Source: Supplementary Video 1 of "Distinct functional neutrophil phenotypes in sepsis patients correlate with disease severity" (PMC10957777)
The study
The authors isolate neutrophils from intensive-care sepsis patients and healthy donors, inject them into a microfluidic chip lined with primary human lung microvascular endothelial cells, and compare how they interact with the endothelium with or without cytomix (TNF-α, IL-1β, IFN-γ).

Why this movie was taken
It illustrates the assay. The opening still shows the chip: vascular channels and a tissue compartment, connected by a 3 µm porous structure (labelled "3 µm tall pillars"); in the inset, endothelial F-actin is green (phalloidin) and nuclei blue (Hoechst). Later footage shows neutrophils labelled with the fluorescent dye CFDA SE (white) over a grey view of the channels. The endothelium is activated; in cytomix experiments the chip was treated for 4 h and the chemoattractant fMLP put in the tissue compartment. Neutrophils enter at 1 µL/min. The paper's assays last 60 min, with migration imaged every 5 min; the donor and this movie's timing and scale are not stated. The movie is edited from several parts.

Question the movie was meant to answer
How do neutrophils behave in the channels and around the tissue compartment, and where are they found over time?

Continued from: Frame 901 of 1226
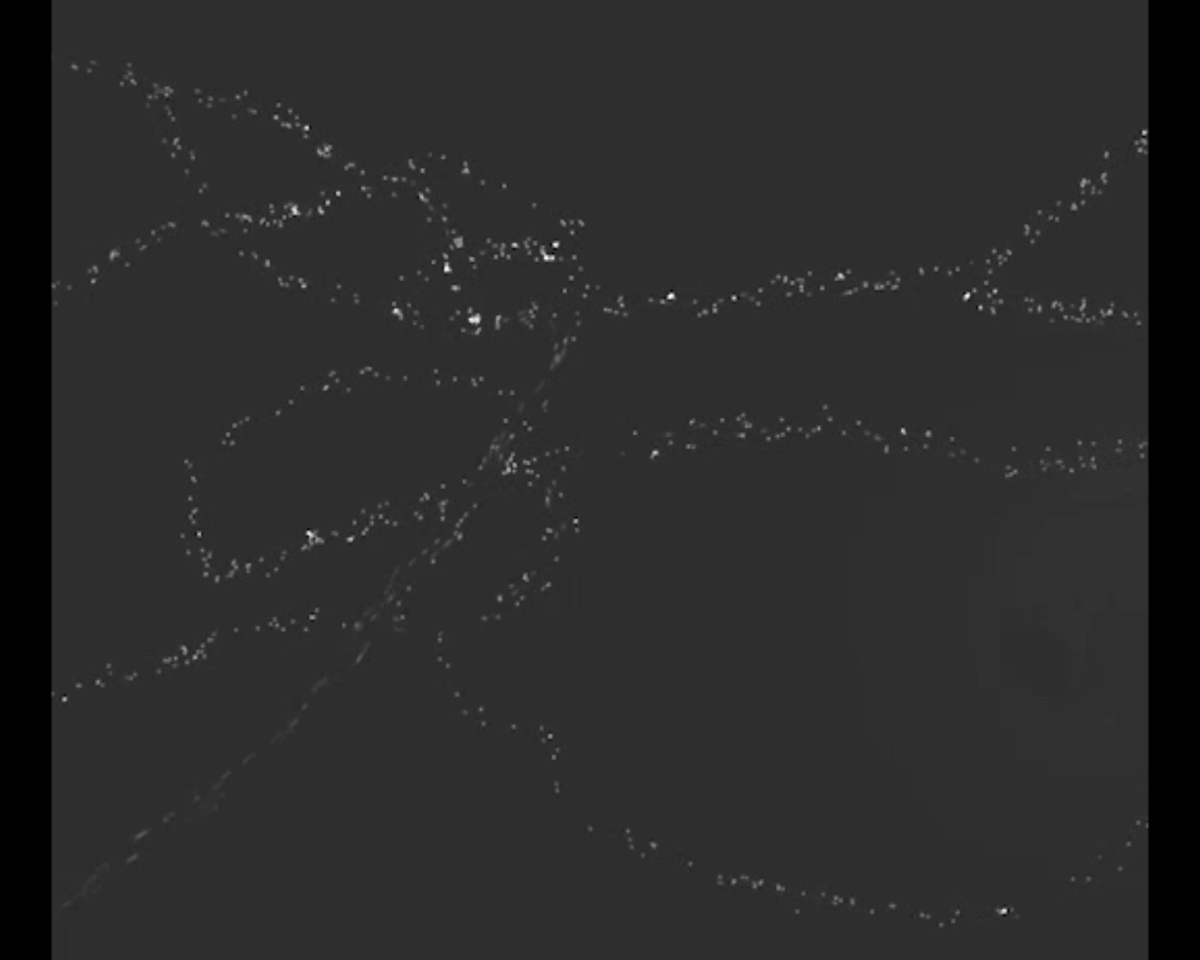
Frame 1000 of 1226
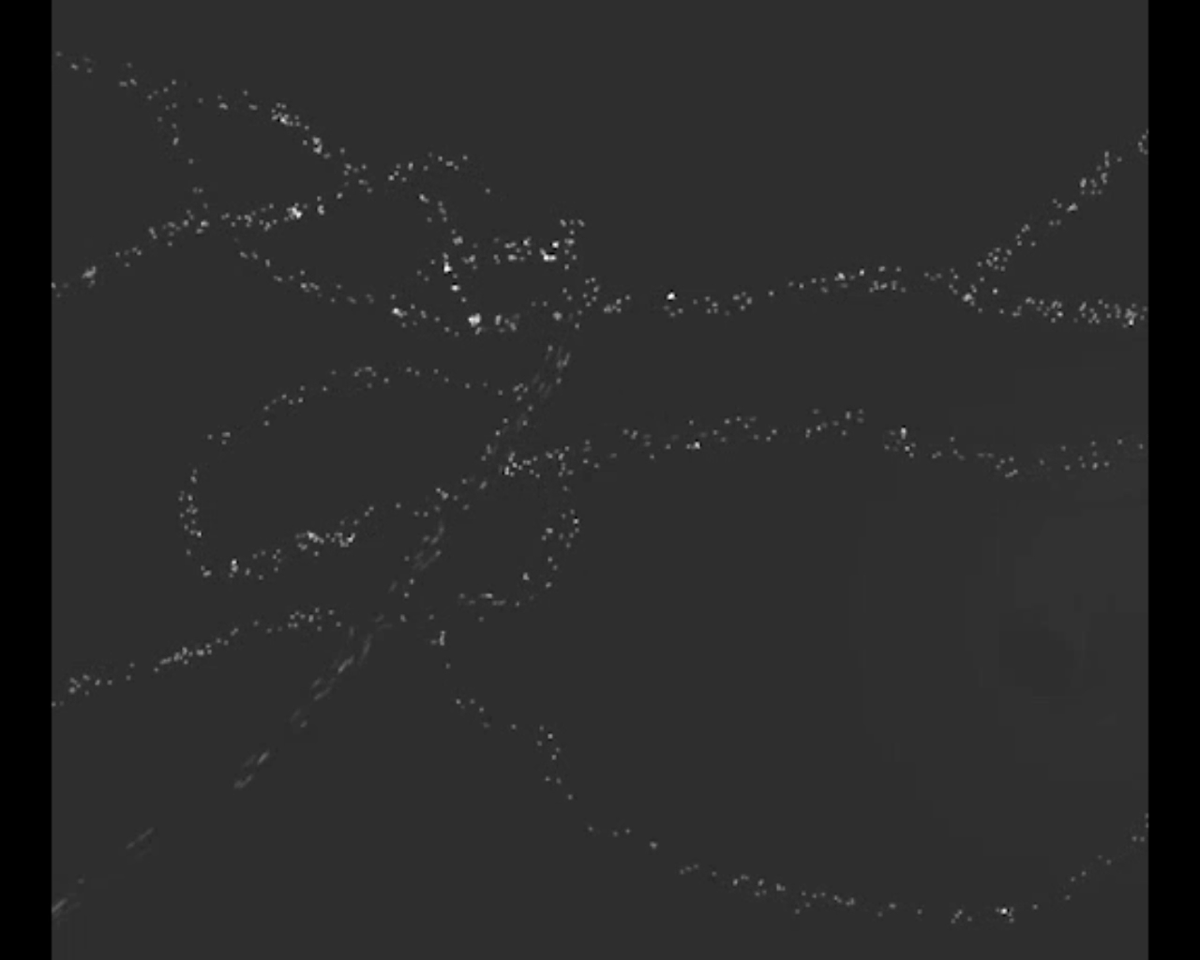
A creeping neutrophil in the upper flanking channel arrests against cells that were already adhered. The bright cell reaches the first marked pair on the compartment-facing side, slides past the nearer cell, stops beside the farther one and stays there for the rest of the interval while neighbours are exchanged. Its halt at this exact spot suggests that the held pair helped to catch it, for example through L-selectin binding PSGL-1, before integrins fixed it. Endothelial chemokines or leaking fMLP acting at the same place, or simple obstruction, could do the same.

In the large curved loop, neutrophils gather late in the interval around a cell held just upstream of the persistent bright spot, and most stay. Neutrophil-to-neutrophil capture could explain this too, but slow flow could also collect them.

Other single cells stop in the flanking channels, and held spots reach about 220, roughly two-fifths of the cells visible at one time. The older bright cells hold, while inlet supply still arrives in bunches. No neutrophil is evident inside the tissue compartment.

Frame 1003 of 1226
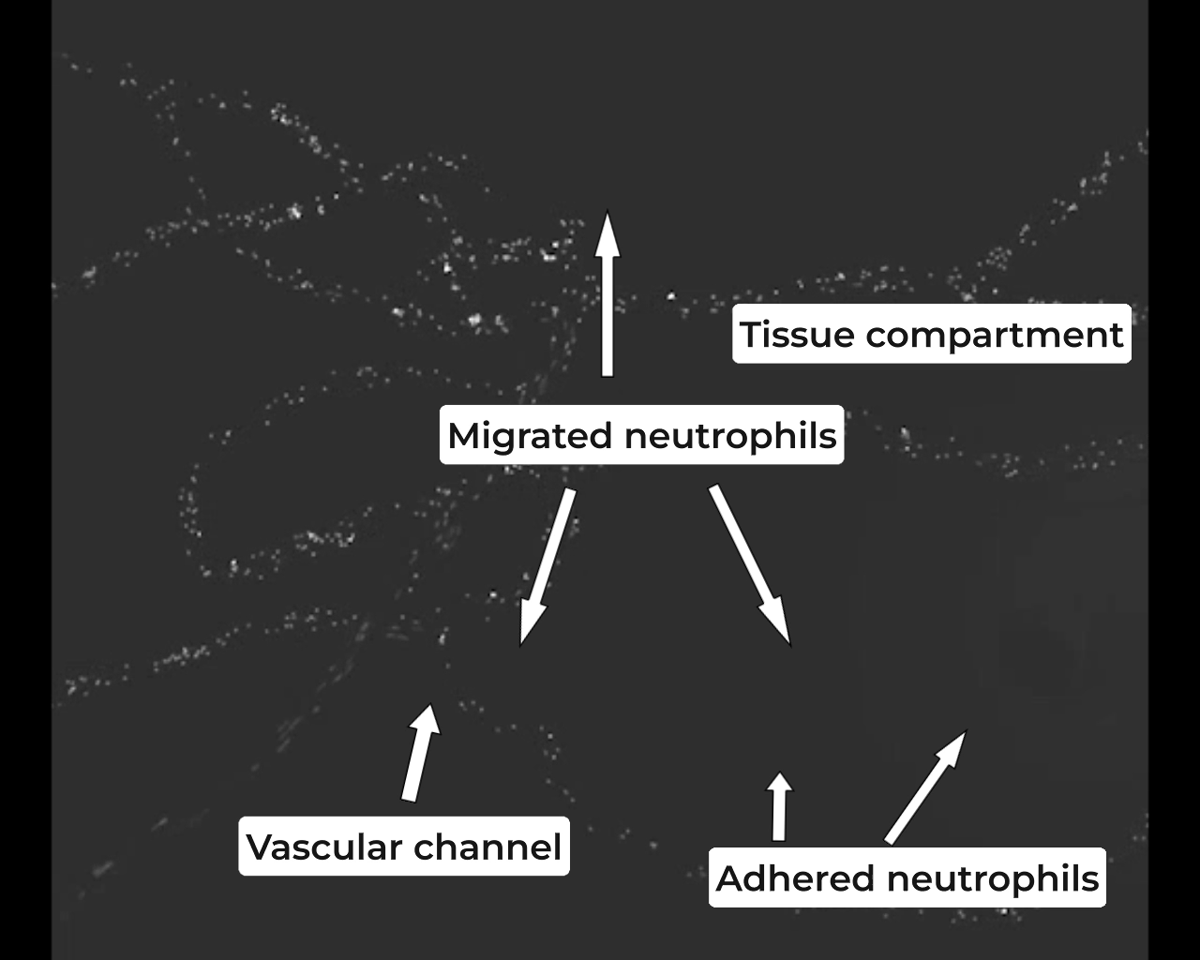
No neutrophil visibly leaves the vessels over this very short interval; delivery and retention simply continue. Streaked cells in the inlet are rearranged, while the bright cells in the small loops and lower flanking channel hold their places with unchanged brightness.

The authors' new labels name the next step, migrated neutrophils, but they do not fit this layout: the migration arrows end where no crossed cells are evident, and an adhesion arrow ends inside the empty tissue compartment. They probably belong to another view and are not evidence of crossing here. The label also hides the upper-channel neutrophil that arrested beside the marked pair, so it cannot be followed further.

In other studies, arrested neutrophils crawl using Mac-1 to suitable endothelial junctions (PMC3603207), pass them with help from PECAM-1 and JAMs, and squeeze their lobed nuclei through gaps. Here, the 3 µm barrier would add a second squeeze toward fMLP.

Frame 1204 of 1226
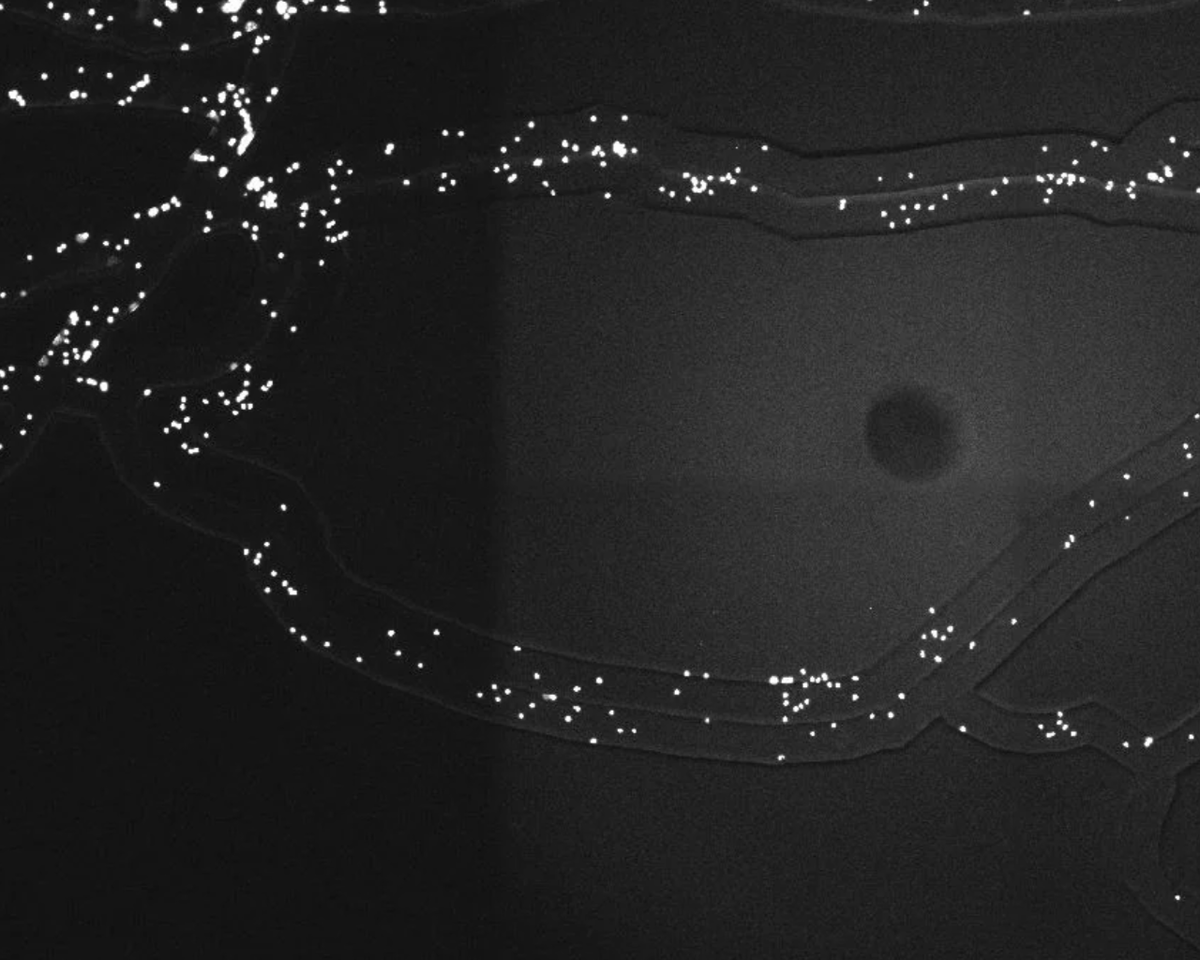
Neutrophils have apparently crossed the endothelium, but most of the candidates remain near the edge of the tissue compartment. The movie has cut to a closer view in which every cell then stays fixed, so this is a still and shows outcome, not movement. The authors' labels now match cells: those called adhered sit on or beside the outer vascular wall, while those called migrated lie along the compartment-side edge of the band between channel and tissue. Many others occupy that band, and almost none lie deeper.

To get there, cells probably passed endothelial junctions and squeezed nucleus and all through the 3 µm openings, steered by fMLP. A shallow gradient, receptor desensitisation or too little time could keep them at the edge. My earlier searches of the open interior could have missed such cells.

Dense clumps at the junctions suggest local adhesion or aggregation. The crossing itself is unseen, and this may be a different experiment.

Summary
Human lung microvascular endothelium lines branching channels around a tissue compartment, separated by a 3 µm barrier (frames 1–55, stills). Flow brings in neutrophils; selectins can slow them, integrins arrest them, and fMLP can draw them across.

When the movie cuts to the populated network (frame 301), neutrophils streak through the inlet but slow in side branches, where flow divides. From the start many, mostly dim single cells, are fixed in every side branch while others pass. Cells in the flanking channels, labelled as rolling around frames 535–679, creep away from the central junction; most travel on, but some slow, stop and stay. Holds are seldom undone, so fixed spots about double, from roughly 110 to 220, or from a quarter to two-fifths of the cells visible at one time. The sites labelled as adhered stay occupied without a break across frames 700–898, and around frame 937 a creeping cell stops against one of those adhered pairs. After another cut, a still (frame 1204) shows neutrophils in the channels and the barrier band, some at its tissue-side edge and almost none deeper.

Frame numbers give order only; real time is not stated, and the edited parts may not be one continuous experiment.

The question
Largely answered for the channels. Neutrophils show fast transport, slow creeping that fits rolling, and lasting retention that fits adhesion, with creep-then-stop sequences visible throughout frames 301–1000. Retention builds up steadily without an overall fall in flow speed. Around the tissue compartment the answer is partial: neutrophils occupy the flanking channels throughout the live footage, with none evident in the interior. The closing still places many in the barrier band and at its tissue-side edge, so some have apparently left the vessel. No crossing is followed, and the cut leaves its timing unknown. The movie cannot compare sepsis with health, or cytomix with no cytomix.

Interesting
1. Neutrophils in and beside the barrier form patches separated by sparse stretches (frame 1204). Leaky endothelial sites, or early cells recruiting others through LTB4, could explain this. The patches are clear; the cause is a guess. Test by imaging VE-cadherin live during crossing and blocking the LTB4 receptor BLT1.

2. Apparently migrated neutrophils stop near the compartment edge. A shallow fMLP gradient, receptor desensitisation, damage from squeezing or simply too little time could hold them there. I am fairly sure of the distribution, not of arrest. Test by tracking cells for longer, measuring a tracer gradient and varying the fMLP dose.

3. In the two flanking channels, about three-quarters of the held cells (30 of 40 late in the live footage) lie on the tissue-facing side of the stream of moving cells; channels away from the compartment are more even. Leaking fMLP could arrest cells there, as it raises adhesion in mouse venules (PMC2217554), but channel curvature or uneven flow could too. Confidence is moderate for the pattern, low for the cause. Test by leaving out fMLP and mapping flow.

4. Held cells may catch others: the creeping cell stops beside an adhered pair (around frame 937), and clumps in the small loops and the curved loop gain cells. L-selectin binding PSGL-1 could do this; obstruction or low shear is possible. Confidence is moderate for the events, low for the mechanism. Test with L-selectin or β2-integrin blockade and inert beads.

